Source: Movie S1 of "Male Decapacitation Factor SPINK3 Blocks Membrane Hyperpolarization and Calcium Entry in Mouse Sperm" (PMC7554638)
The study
The authors use recombinant SPINK3 to ask whether and how this seminal vesicle protein affects mouse sperm during capacitation, the changes that make sperm able to fertilise. They examine acrosome reaction, membrane potential, calcium and motility.

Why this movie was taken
By its caption it is the BSA recording without SPINK3, for comparison with a movie of SPINK3-treated sperm. Non-capacitated mouse sperm from the cauda epididymis were loaded with the calcium dye Fluo-3 AM and stuck by the head to laminin-coated glass, in medium with bicarbonate. Single panel, confocal, 400x magnification, pseudocolour: dark blue is low Fluo-3 signal, through green and yellow to red for high. Baseline was about 10 s, then BSA (3 mg/ml) was added; the calcium ionophore A23187 (10 µM) was added later to identify responsive cells, and a label marks it. A clock in the frames runs from 0 to 598 s. No scale bar is visible in the first and last frames.

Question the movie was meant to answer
Does the calcium signal of individual sperm change after BSA and, if so, when, where in the cell, and in which cells?

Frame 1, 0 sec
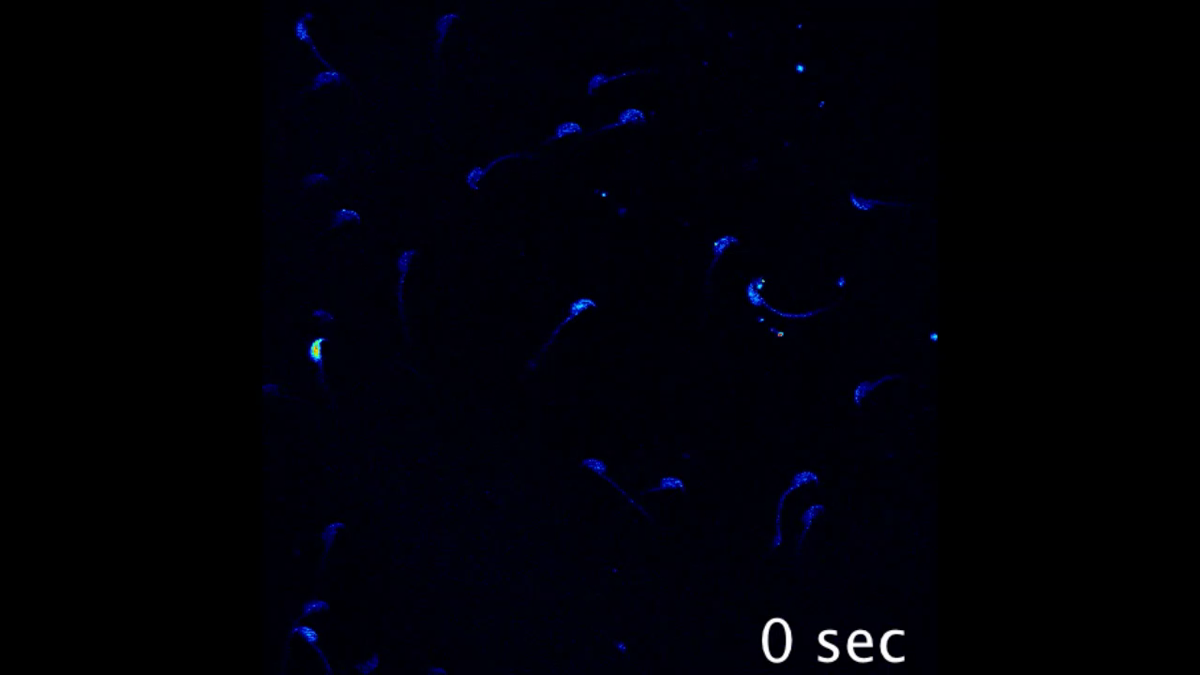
These are mouse sperm from the cauda epididymis, stored but not yet capacitated: each has a hooked head carrying the nucleus and acrosome, a midpiece packed with mitochondria, and a long, thin principal piece. From other work, resting sperm keep cytosolic calcium low by pumping it out, mainly through PMCA4 in the tail. Calcium enters largely through CatSper channels in the principal piece, and a store near the neck may add to it. BSA accepts membrane cholesterol and, with bicarbonate, promotes capacitation; in other studies it also evokes CatSper-dependent calcium rises that begin in the tail and spread to the head. The experiment asks which of these cells respond, when and where.

At this baseline, before BSA, nearly all the sperm appear to be at rest, with weak, patchy Fluo-3 signal in the head and a fainter trace along the midpiece; most principal pieces are too thin or dim to follow. The cells already differ: one head is far brighter than the rest, and another is moderately raised with a visible midpiece. The brightest cell may have lost calcium control through damage or spontaneous activation, but Fluo-3 is not ratiometric, so heavier dye loading could also explain it. Each sperm must therefore be judged against its own baseline.

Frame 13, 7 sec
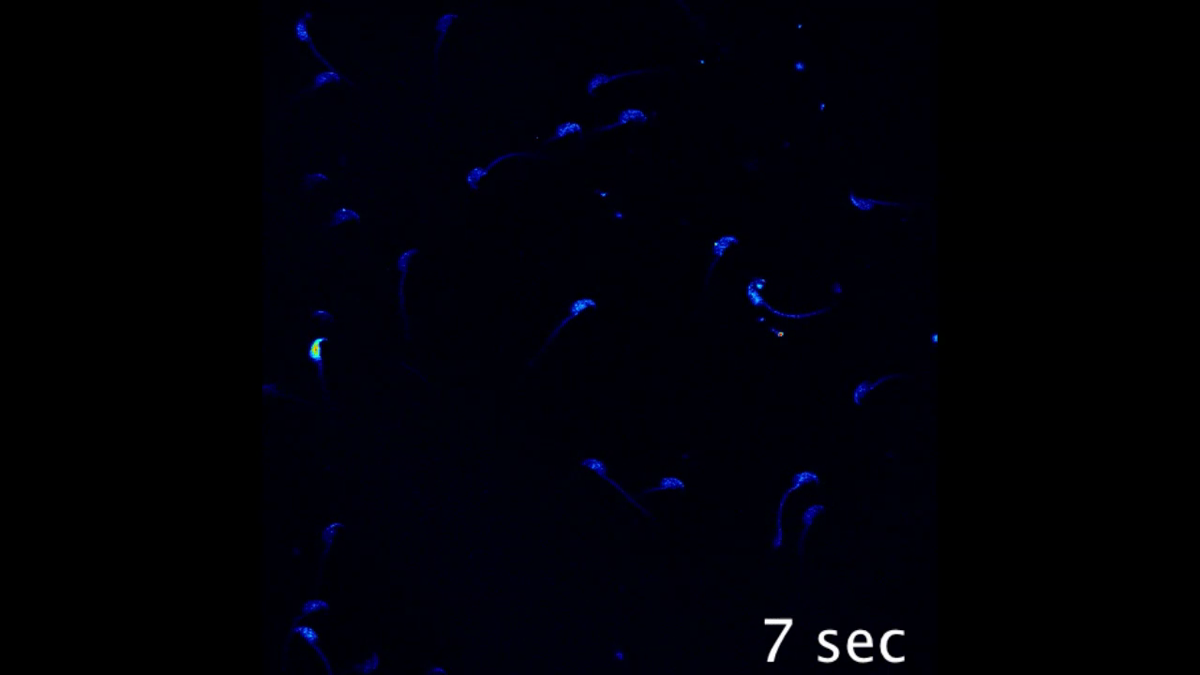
The sperm are still at rest before BSA, with calcium entry and extrusion apparently in balance: over these seven seconds no head or midpiece shows a rise in Fluo-3 that lasts or spreads. The small changes in grainy head signal come and go from one moment to the next, so they set the noise that a real response must exceed.

The brightest head stays bright without decaying or spreading its signal into the midpiece. That makes a brief spontaneous calcium spike less likely, and favours either sustained high calcium or heavier dye loading. Its retained dye also argues against a grossly ruptured membrane, though not against milder damage.

The visible midpieces keep nearly the same curves, so any flagellar beating is weak there or confined to the dim principal piece. One sperm has a small swelling at the far end of its midpiece, probably a cytoplasmic droplet, a remnant many cauda sperm still carry.

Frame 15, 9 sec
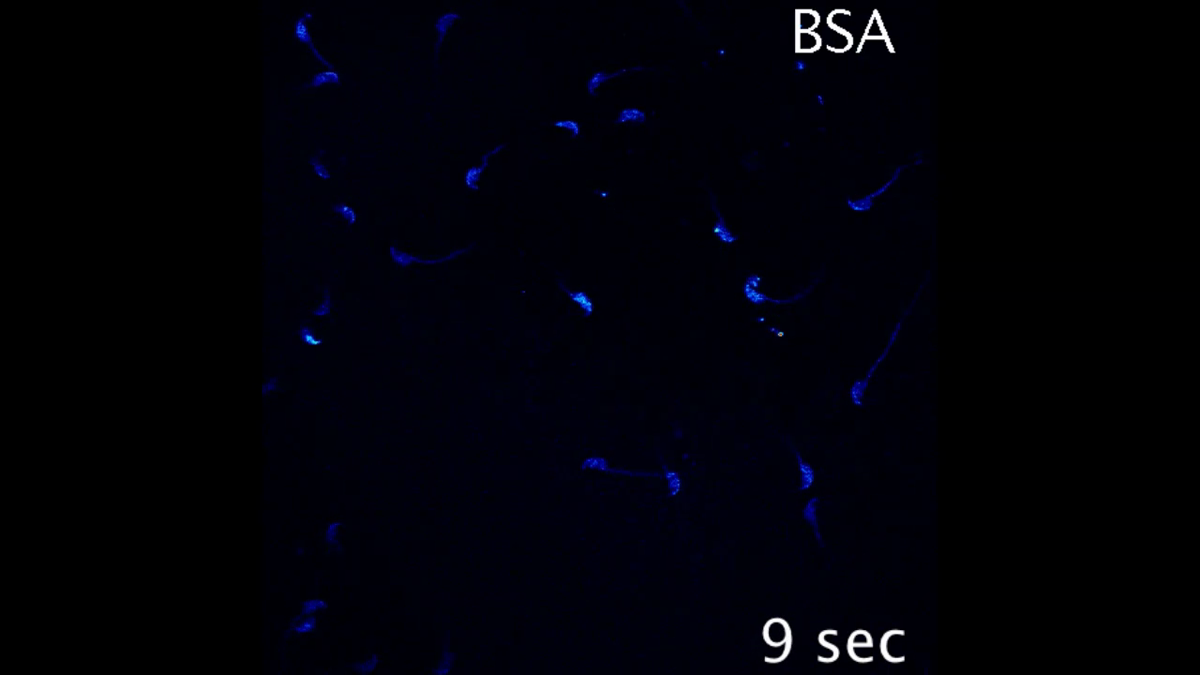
BSA has just reached the sperm, and so far the response is mechanical: many cells swing round on their anchored heads, with no calcium rise. Several midpieces that trailed in different directions now turn toward the same side of the field, some nearly reversing, while their heads stay close to their original sites. Beating would not align separate cells within two seconds, so drag from the added fluid is the likely cause. A few sperm barely move, probably because laminin holds more of the head or because their tails also stick.

No head or midpiece brightens beyond the baseline flicker. Some midpieces fade, and the brightest head pivots and loses much of its signal. Calcium extrusion or dye leakage could contribute there, but a head tilting out of the confocal plane is the simpler explanation. Each cell's baseline therefore needs rechecking once it settles; this interval is too short to rule out a response to BSA.

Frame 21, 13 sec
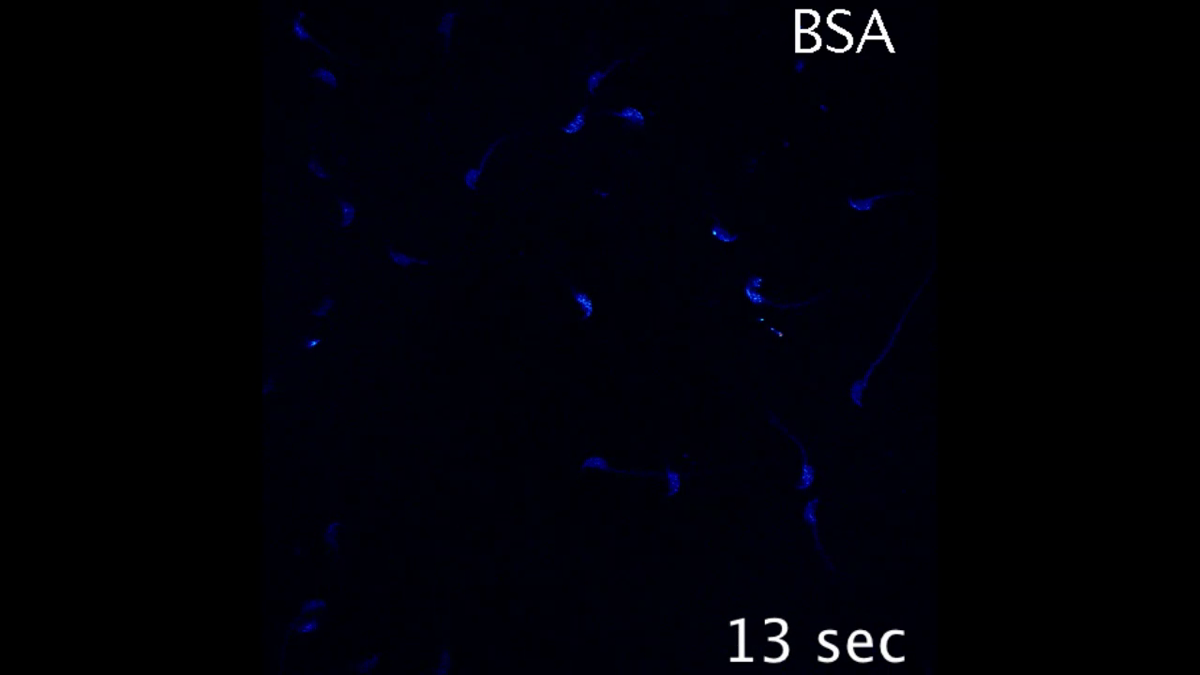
Four seconds after BSA reached them, the sperm show no calcium rise: no head or midpiece gains Fluo-3 signal. Instead, most cells dim, most clearly in the last two seconds. A shared fall in cytosolic calcium is unlikely, because small cell-free particles fade too and one midpiece vanishes beyond its first part while its head stays put. A small focal shift after the fluid addition fits better, so this drop should not be read as calcium extrusion.

The mechanical disturbance is subsiding. One sperm in the upper group swivels sharply on its anchor within the first second, then nearly holds its new direction. Midpieces still change curvature, and two neighbouring sperm lower in the field show more of theirs, probably through residual flow, weak bending or tails moving into the focal plane.

In other work nearly all mouse sperm heads respond within 20 s of BSA, and the principal piece leads the head by two to three seconds (PMC2775032). The absence of a head rise at 4 s is therefore not a failure to respond, and an early rise in the dim principal pieces cannot be excluded.

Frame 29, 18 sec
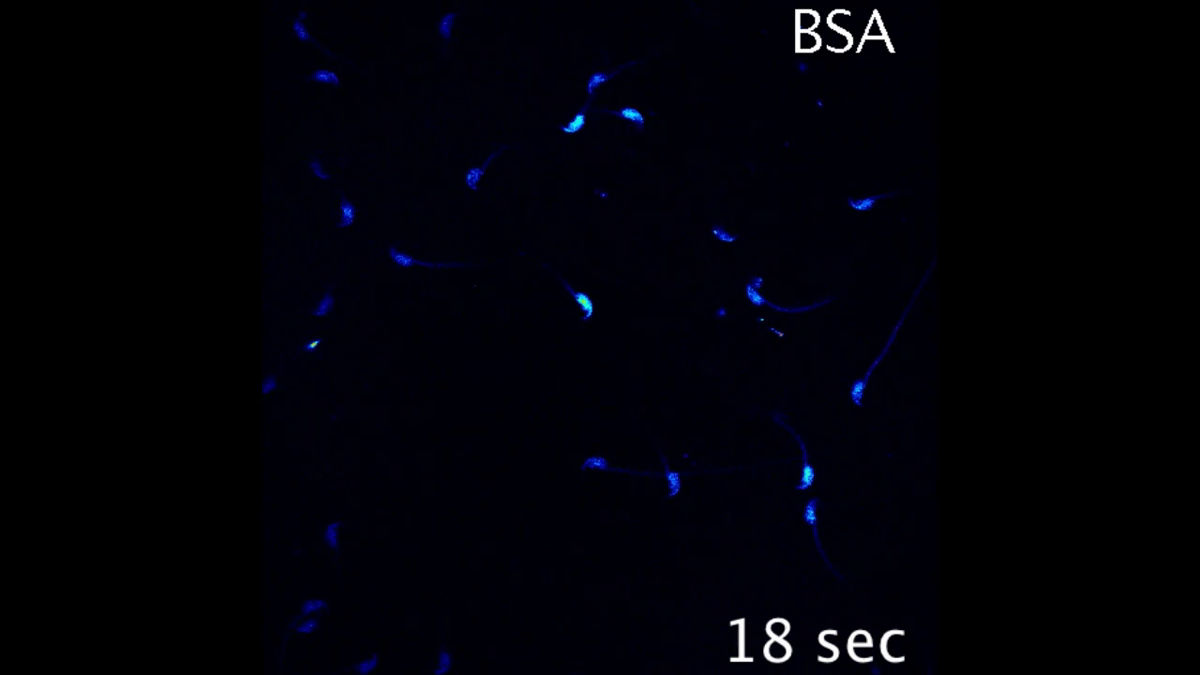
BSA is now raising calcium in the sperm heads, about 6 to 9 s after it arrived. By 15 s Fluo-3 signal has climbed above its pre-BSA level in two neighbouring heads of the upper group and in the upper cell of the lower pair, with the central head just passing its own. By 18 s about 15 of 25 heads that can be followed exceed their pre-BSA level by at least a quarter, several of them more than twofold.

Recovering focus cannot explain this. The fixed cell-free particles, which dimmed together with the heads after the fluid addition, are still at about a third to a half of their earlier signal while the heads overshoot theirs. If anything, the calcium rise is underestimated. Most heads that have not yet passed their starting level lie toward the left edge, where the loss of focus was marked, so later response and poorer focus cannot be told apart there.

Midpieces stay much fainter than heads, with no visible tail-to-head wave. In other work the BSA-evoked rise depends on CatSper and starts in the principal piece, two to three seconds before the head (PMC2775032); such a lead could be hidden in tails this dim. Heads hold their positions, so the flow disturbance has largely ended.

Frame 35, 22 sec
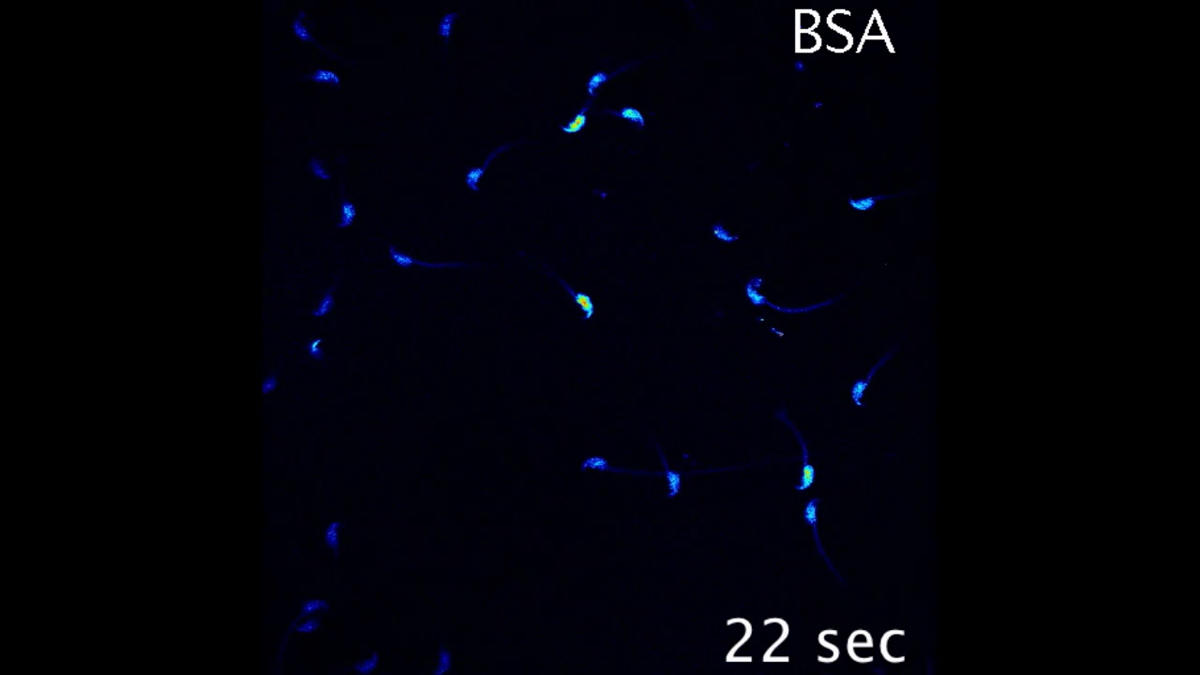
The calcium rise after BSA is spreading through almost the whole population. By 22 s Fluo-3 signal stands above its pre-BSA level in about 22 of 25 heads that can be followed, with a median near 1.8-fold, and the rise is steepest in the central head, the lower head of the upper group and the upper cell of the lower pair. The heads hold position, and fixed cell-free particles remain well below their pre-BSA signal, so refocusing does not explain it. Heads that remain weak in absolute terms, including most on the left, are also climbing from very low starting levels.

In the three strongest heads, signal peaks in the rear and middle, toward the neck, rather than at the hook. Calcium spreading from the tail or released from a neck store would fit, but uneven dye or head thickness could too. Midpieces remain faint, with no resolved wave. One sperm's long tail, crossing its neighbour, is just visible along the principal piece and brightens together with its head, with no clear lead.

Another sperm's long, straight flagellum becomes short and curved by 20 s, probably bending out of the optical section. The small head near the field's edge, brightest before BSA, stays far below its earlier level, as its changed profile suggests a tilt.

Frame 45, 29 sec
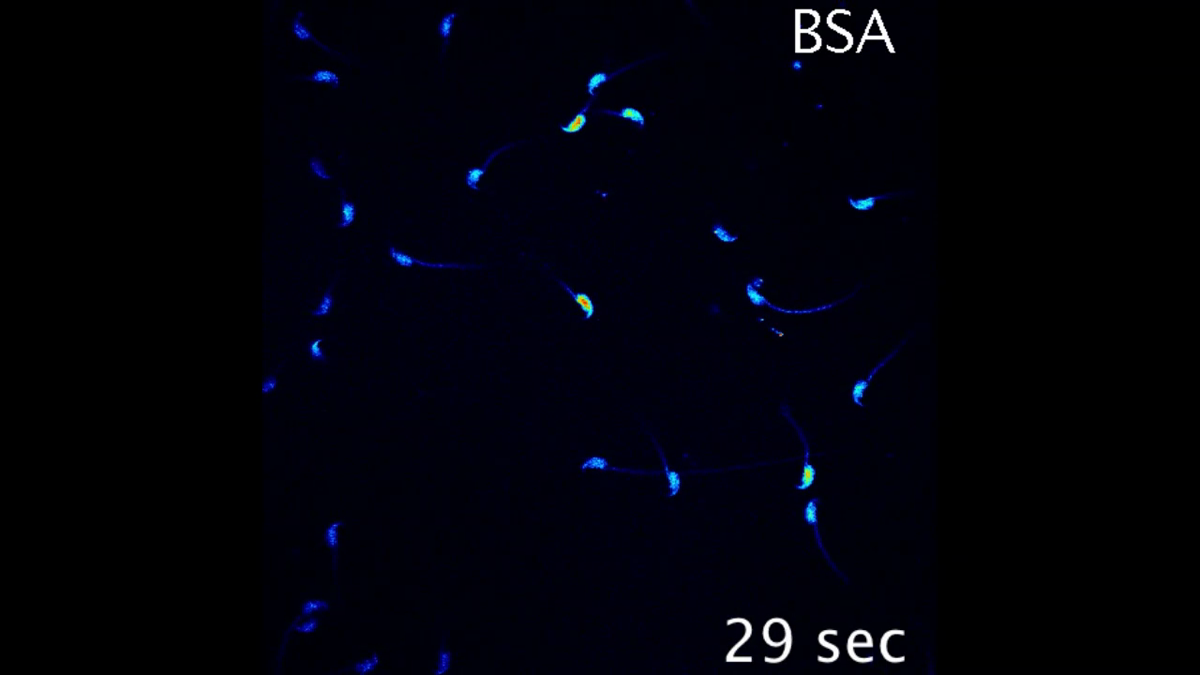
The sperm keep raising head calcium together, now about 20 s after BSA arrived. From 22 to 29 s Fluo-3 signal gains by similar steps in the central head, all three heads of the upper group, both cells of the lower pair and many weaker heads; the median head now stands at about 2.3 times its pre-BSA level. The rise is slower than in the preceding seconds. The strongest cells have by now made roughly 70 percent of the climb to their highest level so far in absolute signal, but in proportion to their own starting point many dimmer heads have responded as much. A slow climb without decay suggests that calcium entry or release is outpacing extrusion, rather than a brief spike.

Several midpieces also become clearer, but they do not visibly lead the heads, so a tail origin remains unproven. The cell-free particles brighten over the same seconds, so recovering focus adds to this shared gain. They are still below their pre-BSA level, however, while most heads are well above theirs.

The lower cell of the pair briefly shows a jagged head at 27 s, probably because it wobbled during scanning, perhaps from a flagellar beat.

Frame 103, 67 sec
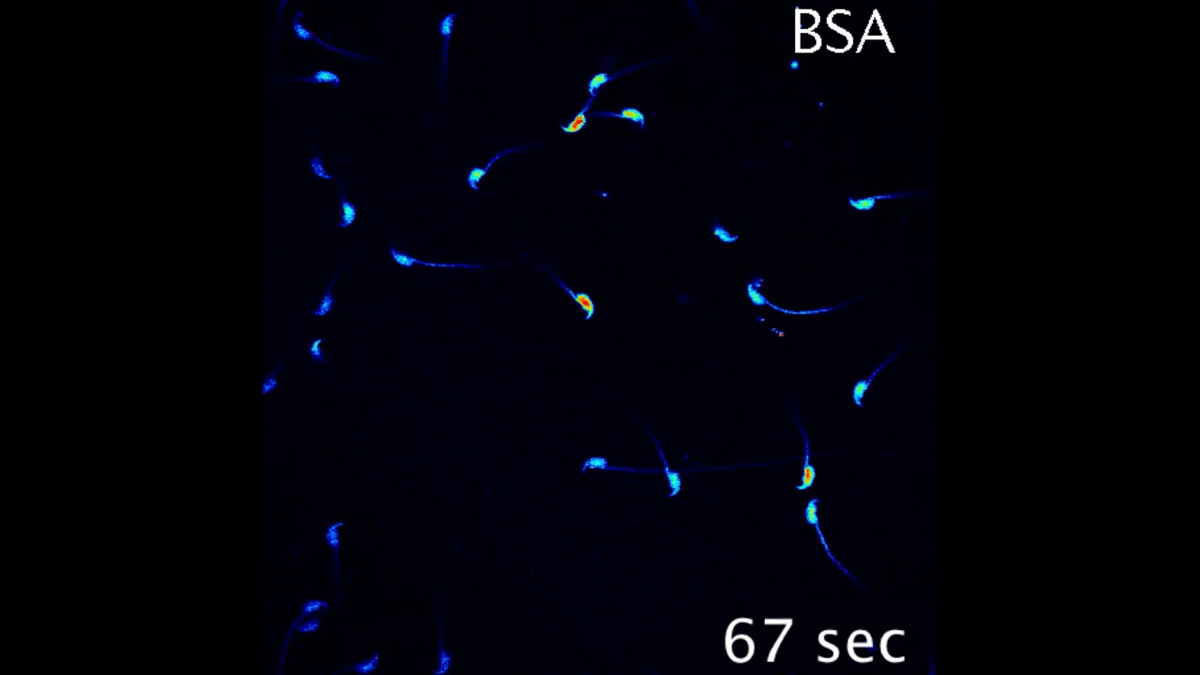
Every sperm head that can be followed against its own start, 25 of them, now shows a calcium response to BSA, and in the strongest cells it is settling into a sustained elevation. The median head stands at about three times its pre-BSA Fluo-3 signal. The central head and the lower head of the upper group gain most of theirs by about 47 s, then stay high; the upper cell of the lower pair climbs a little longer. Heads near the left edge stay dim but keep rising, several reaching half of their gain only at about 50 s, and most end at two to four times their start. Their low absolute signal therefore reflects less dye or a poorer optical section, not absence of a response. Some of their delay may be slow refocusing, because cell-free particles return to their pre-BSA level only during this interval.

In other work the fast BSA-evoked rise needs CatSper and external calcium, is helped by intracellular alkalinisation, and persists when BSA's removal of cholesterol is blocked (PMC2775032). Entry through CatSper outpacing extrusion is thus the likelier cause here, though this movie does not report the route.

Midpieces brighten after the heads. In the lower cell of the pair, the head has gained most of its signal by 42 s and the midpiece becomes distinctly brighter from about 50 s. That shows no midpiece-to-head wave, though an unseen start in the principal piece remains possible. Heads still peak toward the rear and middle.

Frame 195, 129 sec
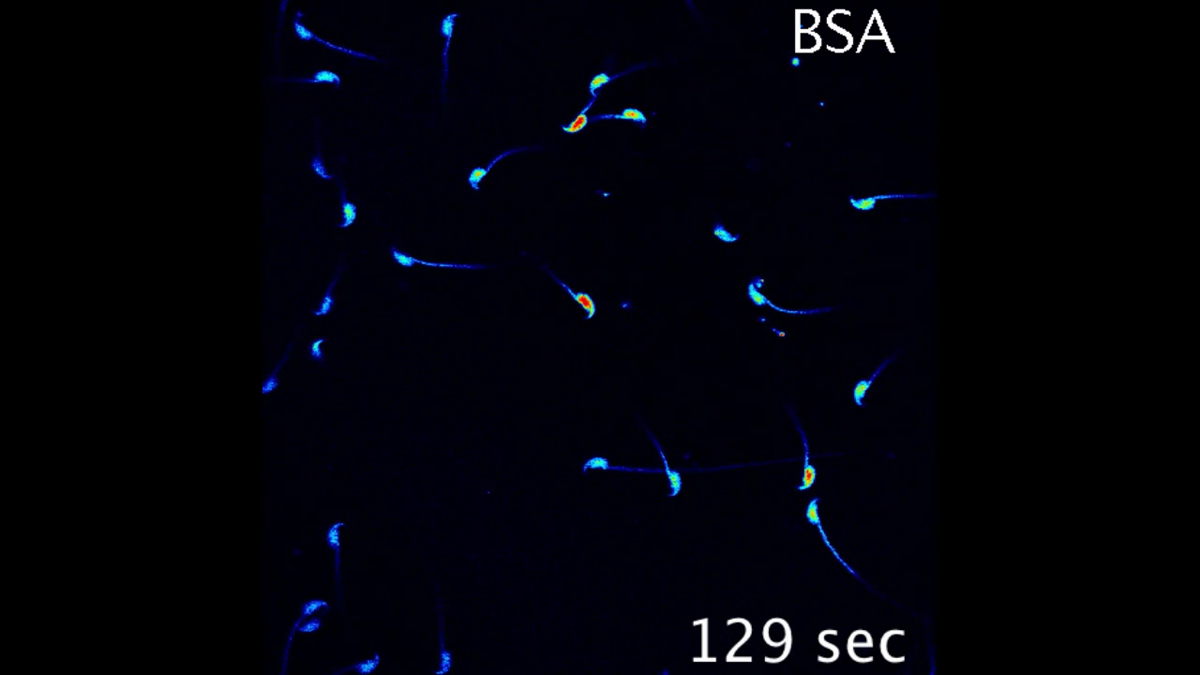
The strongest sperm hold a calcium plateau two minutes after BSA, while the dimmer ones are still creeping up. Between 67 and 129 s the central head and the lower head of the upper group gain only slightly, but parts of both are close to the top of the display, so small further rises there could be hidden. The upper cell of the lower pair changes little beyond flicker. Several left-edge heads gain another quarter or more, taking the median head to about 3.5 times its pre-BSA signal. These cells are responders with weak Fluo-3 signal, not non-responders. No cell decays or visibly oscillates at this sampling, so entry or release and extrusion have probably reached a new balance at higher calcium.

Midpieces also gain gradually, most clearly in the lower cell of the pair, whose head rises only slightly, and in the sperm near the right edge. Calcium may be spreading or entering mitochondria there, but cell-free particles brighten slightly, so focus may contribute. No wave is resolved. No head abruptly loses dye, which gives no sign of gross membrane rupture; Fluo-3 does not directly report acrosome status.

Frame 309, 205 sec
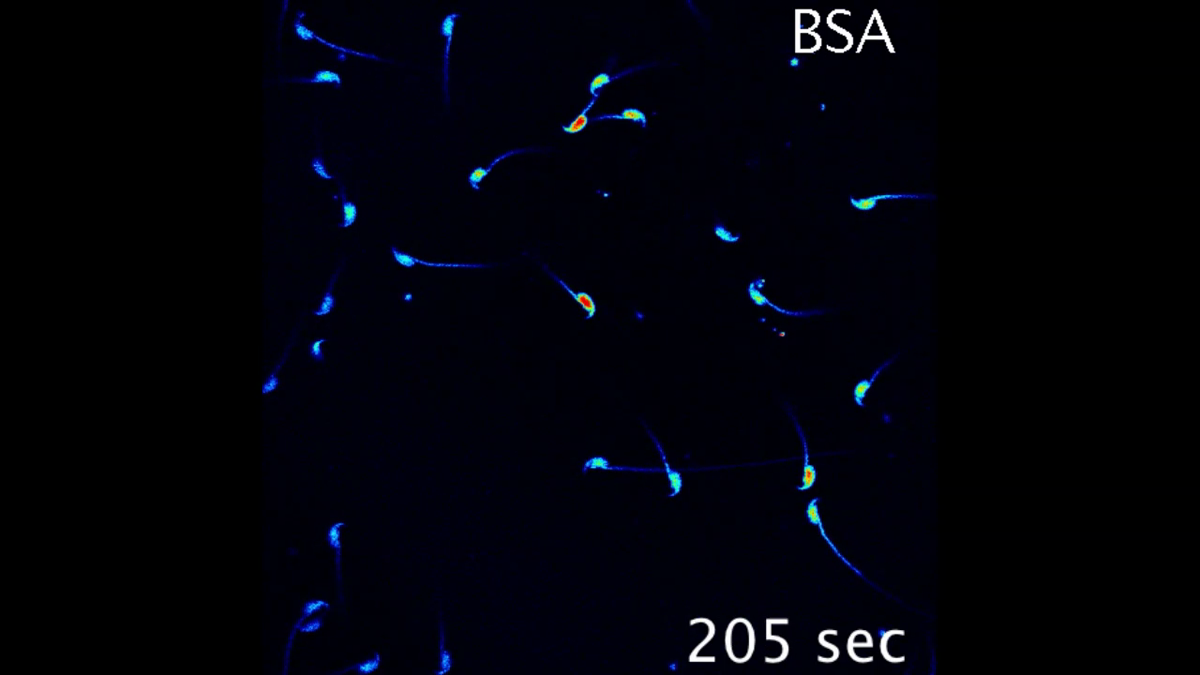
The sperm hold the calcium plateau for another 76 seconds, and the response is now about as general as it will be seen: every head followed lies above its pre-BSA level, at a median of nearly four times. Fluo-3 stays high in the rear and middle of the central head and of the lower head of the upper group. The upper cell of the lower pair only flickers around its raised level, and the dim left-edge heads keep theirs, low in absolute signal but several times their start. Such stability fits a sustained shift in the balance between calcium entry or release and extrusion, because a single brief release should have been pumped away by now. It also suggests that dye loss and bleaching are slight, or are offset by a small continuing rise.

The midpiece of the lower cell in the pair stays visible but no longer gains steadily, so its calcium has probably levelled off too. Some other midpieces, such as that of the sperm near the right edge, still brighten. Flagella change curvature slightly while heads stay put, through weak bending or passive drift, and their changing fit in the optical section could explain small midpiece fluctuations.

